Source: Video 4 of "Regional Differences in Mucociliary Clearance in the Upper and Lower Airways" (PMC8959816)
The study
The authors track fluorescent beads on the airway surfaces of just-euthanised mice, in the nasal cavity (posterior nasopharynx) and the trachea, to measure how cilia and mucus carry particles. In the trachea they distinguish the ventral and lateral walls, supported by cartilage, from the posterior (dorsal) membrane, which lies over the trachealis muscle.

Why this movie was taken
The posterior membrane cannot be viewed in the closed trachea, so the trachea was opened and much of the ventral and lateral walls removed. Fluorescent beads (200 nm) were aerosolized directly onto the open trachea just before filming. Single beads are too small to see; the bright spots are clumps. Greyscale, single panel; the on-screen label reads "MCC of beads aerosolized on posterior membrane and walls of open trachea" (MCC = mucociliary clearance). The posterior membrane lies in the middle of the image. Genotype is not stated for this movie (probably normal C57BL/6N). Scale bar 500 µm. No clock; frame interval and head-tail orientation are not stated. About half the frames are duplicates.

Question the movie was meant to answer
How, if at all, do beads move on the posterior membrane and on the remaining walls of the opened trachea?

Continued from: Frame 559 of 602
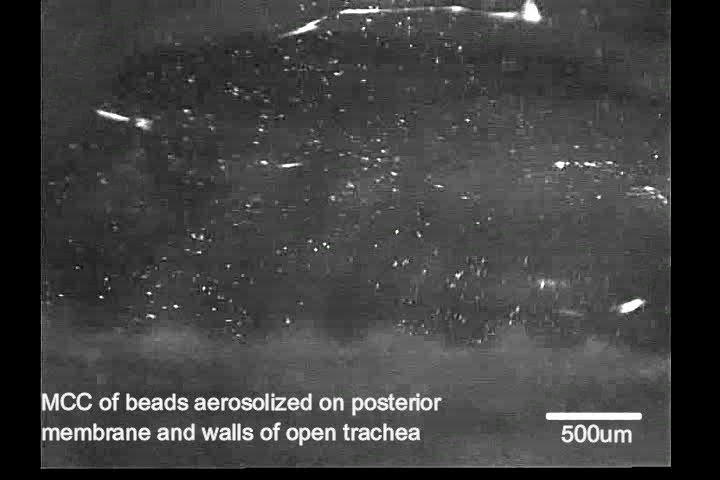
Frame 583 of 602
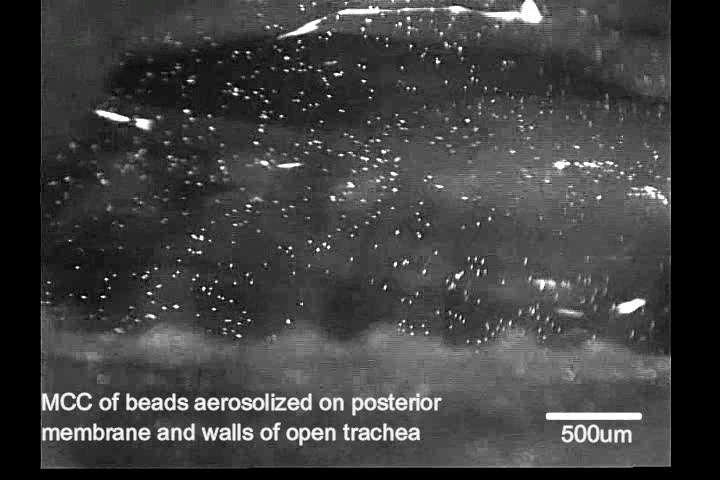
The posterior membrane's cilia are probably still at work: once the signal returns, the stream's clumps have gained about 20 µm on average and up to about 120 µm, all along the usual path. The fastest is in an upstream lane; others approach the strand at 2–3 µm per frame. This is within the range of earlier intervals, so the flow has not collapsed, although it now carries fewer clumps, particularly downstream.

On the walls, clumps regain their signal over roughly the first dozen frames at the sites where they had dimmed and stay within about 6 µm, as do the rows and the bright fibre. The fading was therefore not clearance. The strand also keeps its place in the stream. The walls' stillness beside a strip that still flows argues against general drying or death of the tissue as its cause, and leaves local trapping, weak coupling or locally inactive cilia.

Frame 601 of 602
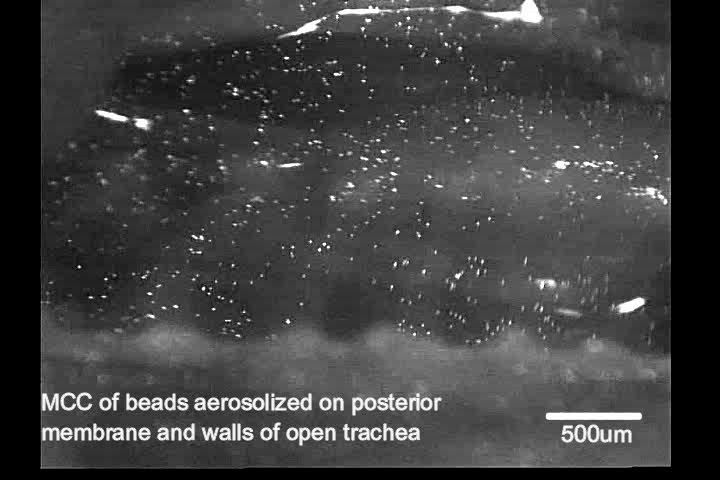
The posterior membrane is still transporting as the movie ends. Its stream gains about 15 µm over these frames and some 45–50 µm at the fastest, while the walls' clumps, the rows and the bright fibre stay within about 5 µm. Many clumps fade and recover, so this was another imaging loss, not clearance.

Across the movie, then, a narrow strip carries beads steadily in one direction along the airway, past a fixed strand and through repeated jolts, while most clumps on the walls stay where they landed. Cilia on the membrane are the likeliest drive; a drainage groove is less likely but not excluded. Opening the airway has not abolished transport, so the walls' retention probably reflects local trapping in mucus, weak coupling of their cilia to the beads, or local damage from the cut. Resolving them would need direct views of beating cilia and mucus.

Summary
Tracheal ciliated cells normally push surface liquid and mucus toward the larynx, and cilia can keep beating for a time after death. Here the posterior membrane, by the authors' description the small stream of moving beads mid-image, carried bead clumps in one direction from frame 1 to 601. A few upstream lanes converged on a line some 50–100 µm wide, which slanted toward one cut edge. Clumps typically moved 1–2 µm per frame, and the fastest commonly 3–8; one went about 1.7 mm between frames 1 and 585. By frame 85 part of an aggregate in the stream had broken free; it passed the bright fibre by frame 161 and left view before frame 233. The rest stayed as a fixed strand, past which clumps kept sliding. Late on, fewer clumps reached the downstream end, but the flow continued. Hundreds of clumps on the walls, and the rows, stayed where they were. The shared jumps between frames 235 and 375 and near 431–487 were shifts of the preparation or view, and the repeated dimmings were not clearance.

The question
Answered for this preparation: beads move along the posterior membrane in a narrow stream and scarcely at all on the walls, where only a few isolated clumps creep. Against fixed clumps, the stream gained about 115 µm on average in frames 93–161 and 60 µm in 489–557, while most wall clumps moved less than 6 µm. The two-frame intervals are too short to show it. Another movie of this study, an opened wild-type mouse trachea labelled as posterior membrane, also shows beads moving in longitudinal strings, which supports this reading. Speed in real time cannot be given, because the frame interval is unknown; the stream probably heads toward the larynx, but orientation is not stated. The edge of the membrane is not visible, so some still clumps may lie on its margins. Cilia were not seen, and a contribution from drainage is not excluded.

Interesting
First, transport is confined to a strip although the aerosol reached the whole surface. Walls and membrane share the same air and time after death, so general drying or death does not explain the walls' stillness; local mucus trapping, weaker coupling to cilia or cutting damage could. Confidence in the contrast is high, in its cause low. Imaging ciliary beat and labelled mucins on both surfaces would test it.

Second, a strand stayed fixed in the stream while clumps collected along it, slid past in file and left from its far end (frames 85–601). It may be mucus tethered to the epithelium; in newborn piglets, goblet-cell mucin is proposed to anchor moving mucus bundles [PMC5596833]. I am confident that it is fixed, less so that it is mucus; staining mucins during tracking would test this.

Third, at the edge of the stream's middle stretch, single clumps ran backward, by about 80 µm (frames 97–127), 150–180 µm (about 263–313) and 60 µm (517–557), while neighbours went forward. A small eddy where ciliary fields meet, or over uneven tissue, is likely; confidence is moderate. Mapping cilia orientation and surface relief there would test it.

